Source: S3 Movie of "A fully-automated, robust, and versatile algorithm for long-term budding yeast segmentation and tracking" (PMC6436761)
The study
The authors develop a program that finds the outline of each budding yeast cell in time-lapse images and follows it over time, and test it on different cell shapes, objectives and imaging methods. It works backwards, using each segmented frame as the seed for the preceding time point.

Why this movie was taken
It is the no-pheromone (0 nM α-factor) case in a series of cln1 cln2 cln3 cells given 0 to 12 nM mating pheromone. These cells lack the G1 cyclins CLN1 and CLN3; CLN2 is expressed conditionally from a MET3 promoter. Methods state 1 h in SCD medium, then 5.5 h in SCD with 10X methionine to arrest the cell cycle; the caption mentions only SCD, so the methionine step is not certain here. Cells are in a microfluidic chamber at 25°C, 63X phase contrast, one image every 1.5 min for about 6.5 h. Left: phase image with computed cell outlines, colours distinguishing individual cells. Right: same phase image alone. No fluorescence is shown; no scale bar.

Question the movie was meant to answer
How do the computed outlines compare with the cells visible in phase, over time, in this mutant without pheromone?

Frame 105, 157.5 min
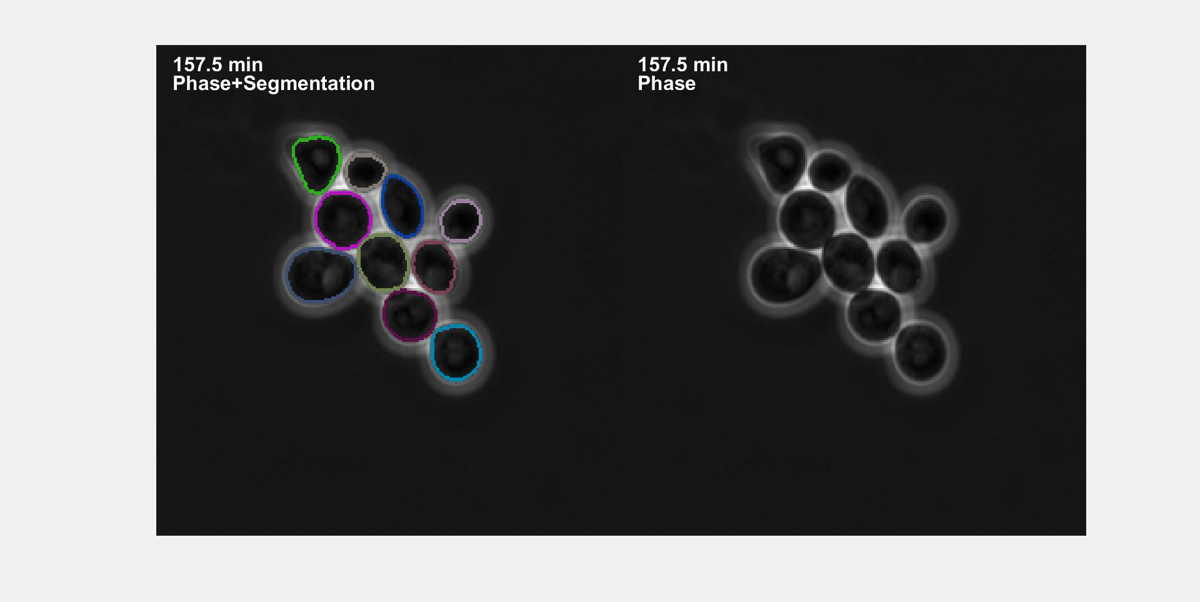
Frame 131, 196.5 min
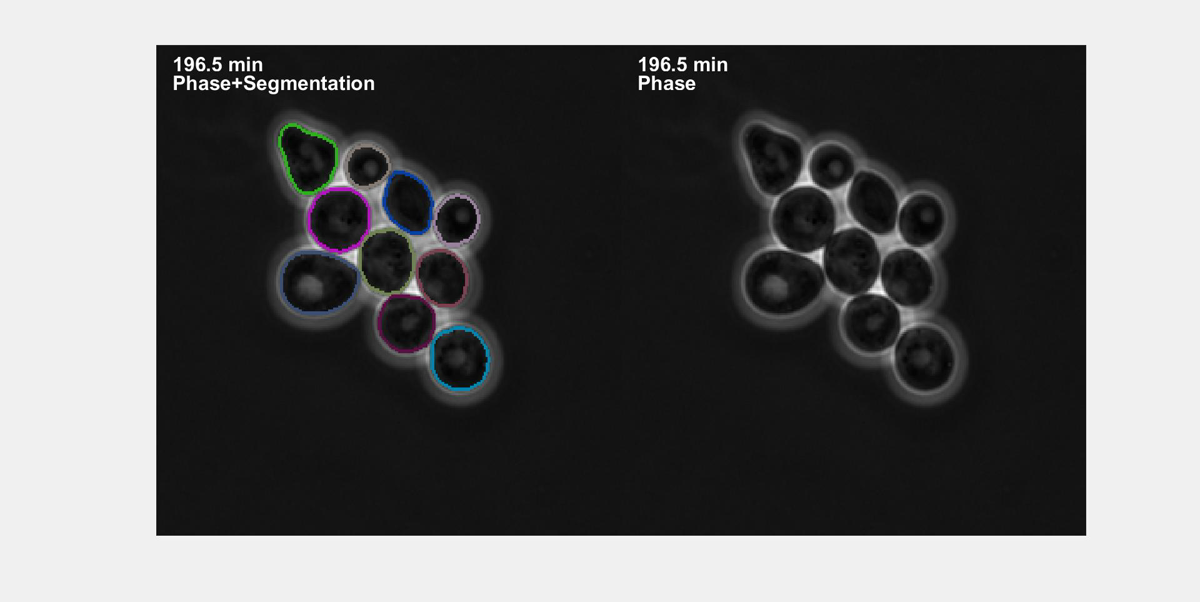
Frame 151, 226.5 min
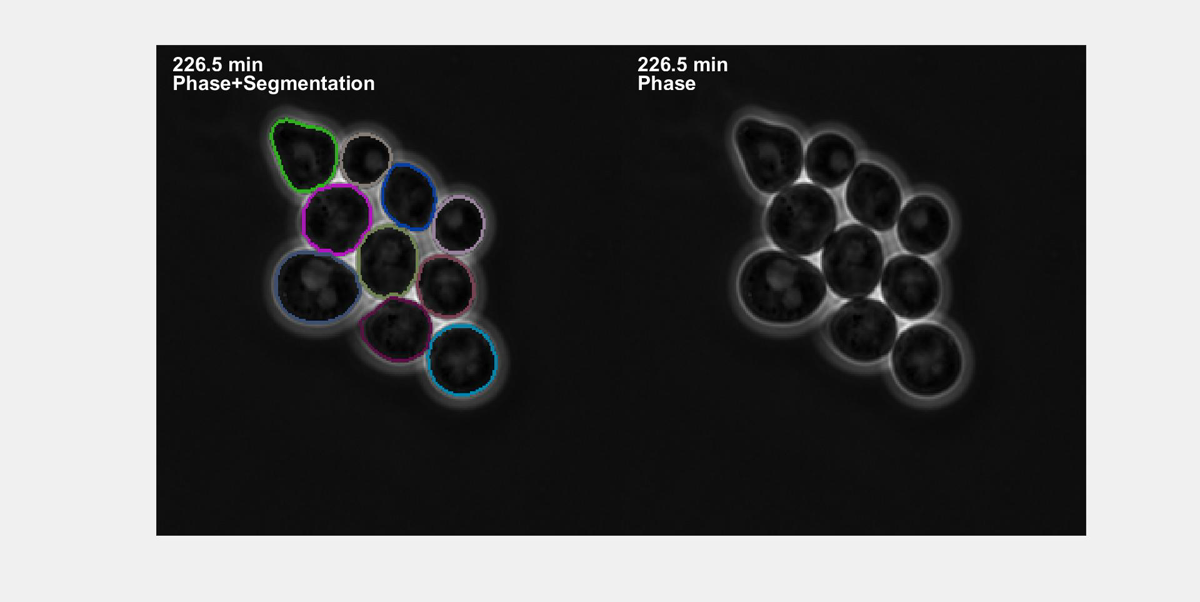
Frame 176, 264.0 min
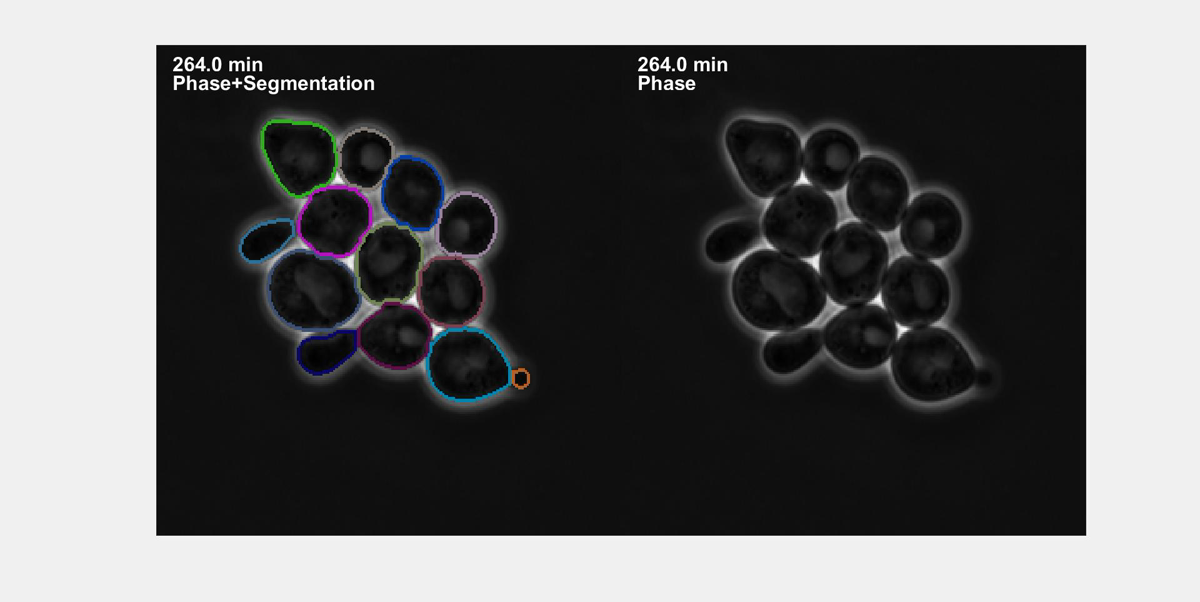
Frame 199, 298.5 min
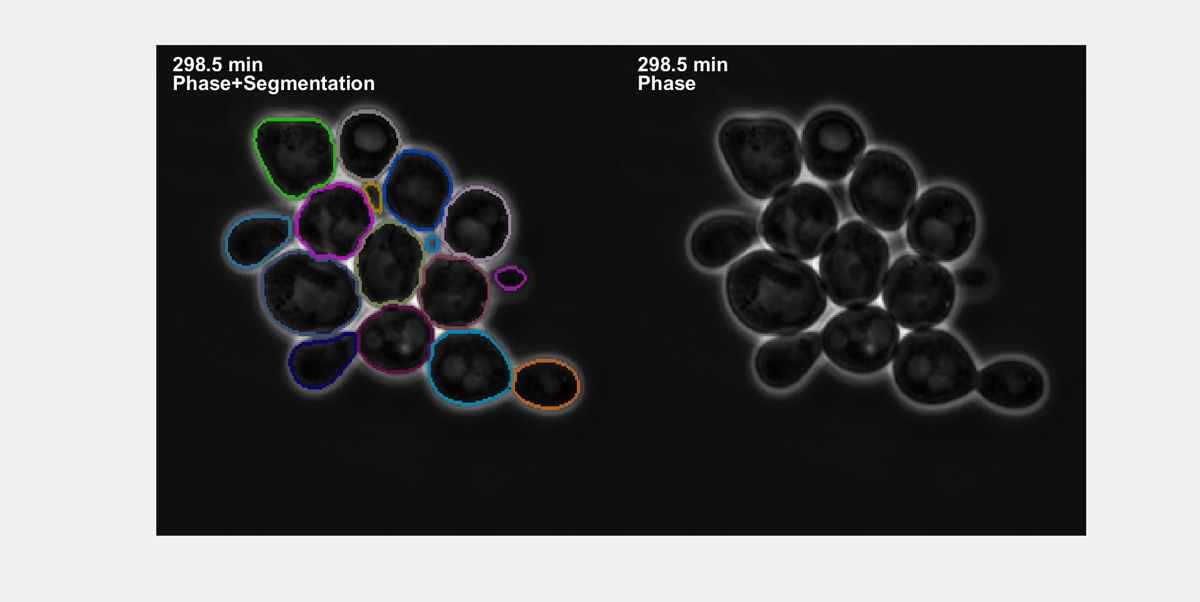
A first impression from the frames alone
A pheromone-free, neckless outgrowth forms at the expected distal bud site and never becomes a clear bud. Seen: from about 140 min this cell draws out a tapered lobe that blunts after about 200 min. The cell becomes large and angular and carries no clear bud, apart from a dim body outlined beside it from about 382.5 min whose mother is unclear. The lobe lies opposite the side where this cell was born. Established: polarity landmarks can mark the pole distal to birth. Inference: the lobe may be an aborted bud site, where polarity was set up and then lost without a neck because Cln-Cdc28 was too low. Weak basal pheromone-pathway signalling released by low Cln2 is an alternative. Residual α-factor or a tilted cell also needs excluding.

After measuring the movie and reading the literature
One yeast cell abandons a cone-shaped outgrowth
One of about ten yeast cells, probably short of the protein that starts budding and given no mating hormone, pushed out a cone-shaped lobe for roughly 45 minutes, then swelled evenly for over three hours, and may finally have budded at a different place.

What cannot be tested comes first. The movie shows phase images only, so the cause of the lobe is open, and there is no second 0 nM movie. The finding is one cell of about ten.

These budding yeast depend on a single conditional G1 cyclin, Cln2. Methods say methionine, which shuts off the MET3 promoter driving CLN2, was added after 1 h in all pheromone series including 0 nM. In the supplied frames no new bud is outlined between 100.5 and 226.5 min, which fits an arrest.

The lobe is real. Between about 126 and 174 min the upper-left cell extends mainly in one sector, from 27 to 40 px, while neighbouring sectors hardly change. No neck is seen. The tip is grey and partly outside the drawn outline at 144-162 min, and the measured radius jumps there, so the duration is approximate. Cells can turn in this chamber, but during the lobe this cell's birth direction moves only 6 deg, and the lobe stays for over three hours.

Three details of the first reading change. The lobe is not exactly opposite birth: it starts 25-38 deg off and settles about 9 deg off. The blunting is mostly overall swelling, since all sectors grow after 174 min and the tip keeps a roughly constant proportion to cell size. And the cell may bud after all: a dim body appears on its shoulder at about 377 min, some 78 deg from the lobe. The round neighbour already carries a bud, which favours the lobed cell as mother, but I judged this by eye.

One other cell gives a comparison. The lower-right cell draws a milder cone, to a ratio of 1.20, and has a bud at that tip at 264 min in the supplied frames. So in one measured neighbour a cone did precede a bud.

The best reading is a polarity site that formed and was lost while Cln2 was low. The nearest paper opened, PMC8177710, reports that cells without Cln2 lose polarity at pheromone-made tips and do not regain it. That supports the loss, but leaves the formation needing residual Cln2 or another cue; Cdc42 can polarise before Start. Weak mating signalling remains a serious rival because the strain is bar1, although none of nine neighbours makes a comparable lobe. In 6 nM pheromone one of four cells in a chain also hooks and then rounds.

The paper shows the end state in Fig 5A without comment. What is left as new is one cell making and losing such a tip with no pheromone added. Far1-Venus and Whi5-mCherry, both in this strain, could be examined first.

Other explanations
1. Weak mating-pathway output, or trace alpha-factor: about 0.25. FOR: MATa bar1 strain, so supersensitive; a neckless cone resembles a weak projection; a hooked cell later rounds in 6 nM. AGAINST: 0 of 9 neighbours in the same flow makes a comparable lobe by eye. Not excluded; needs FUS1 or ste5.
2. Tilt, rotation or focus change: about 0.15. FOR: focus shift near frame 78 and grey tip at frames 96-108; in S5 a cell changes outline abruptly between 165 and 172.5 min, so cells can turn in this chamber; this cell itself turned by about 25 deg between frames 36 and 60. AGAINST: during the lobe its birth direction moves only 291 to 297 deg, and the extended profile lasts over 3 h.
3. Squeezing by neighbours: about 0.05. FOR: another neighbour becomes spindle-shaped at about 156 min (not measured). AGAINST: the lobe points into free space.
4. The lobe is an ordinary bud: rejected; no neck in frames inspected, and it stays part of the cell.
5. Segmentation artefact: rejected; present in raw phase, and the outline under-reports it.
For the late body: bud of the lobed cell about 0.7; second bud of the round neighbour, or a body from another plane, about 0.3.

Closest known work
PMC8177710 (opened at passages): nearest. MET3pr-CLN2 shut off; cells released from alpha-factor without Cln2 lose actin polarity at the shmoo tip and do not regain it; Cln2 needed for budding. Same: a polarised site lost when Cln2 is off. Differs: that projection was made by pheromone, in a Clb2-driven strain. Left as new: 1 cell making and losing such a tip with no pheromone added.
PMC7328677 (opened at passages): review; Cdc42 polarises before Start, robustly only after. Cites Moran et al. 2019 (J Cell Biol), not found in the open set and not read.
PMC5536948 (opened at passages): Cdc24 recruitment activates Cdc42 before cell-cycle entry; Bem1 recruitment does not. Differs: induced by light.
PMC2291192 (opened at passages): loss of all three Clns prevents initiation of bud growth; pcl1 pcl2 cln1 cln2 cells fail to form a focused neck. Differs in genotype and outcome.
PMC13434654 (opened at passages): G1 cyclin-Cdc28 corrects polarity errors; no Cln depletion lobe in the passages read.
PMC10569529 (abstract only): polarity sites relocate in mating cells; pheromone present.

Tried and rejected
Outline area, solidity and eccentricity: insensitive (solidity 0.95-0.98 throughout), as the outline cuts off the tip until about frame 110; replaced by halo radii. 'Blunting' as a separate event: not supported after scaling to cell size. Exact distal placement: not supported. Distal site 'expected': doubtful, since haploids normally bud axially and the strain is MATa; that W303 has a bud4 defect is recalled, not confirmed by the search. 'Never buds': weakened.
Measurements against or limiting my reading: ratio jump at frames 100-104 and map dropouts; noise estimate too low; the cyan comparison used the drawn outline and a maximum tip radius, not the halo sectors, so 1.20 and 1.50 are not interchangeable, and its ratio had levelled off at 1.20 before the bud. One statement in my first report was wrong: a check does not show the cyan bud; the supplied overview does.
Not run: halo profiles for the other 8 cells, shape measurement in the pheromone movies, distance of the late body from each candidate mother, Fig 10.

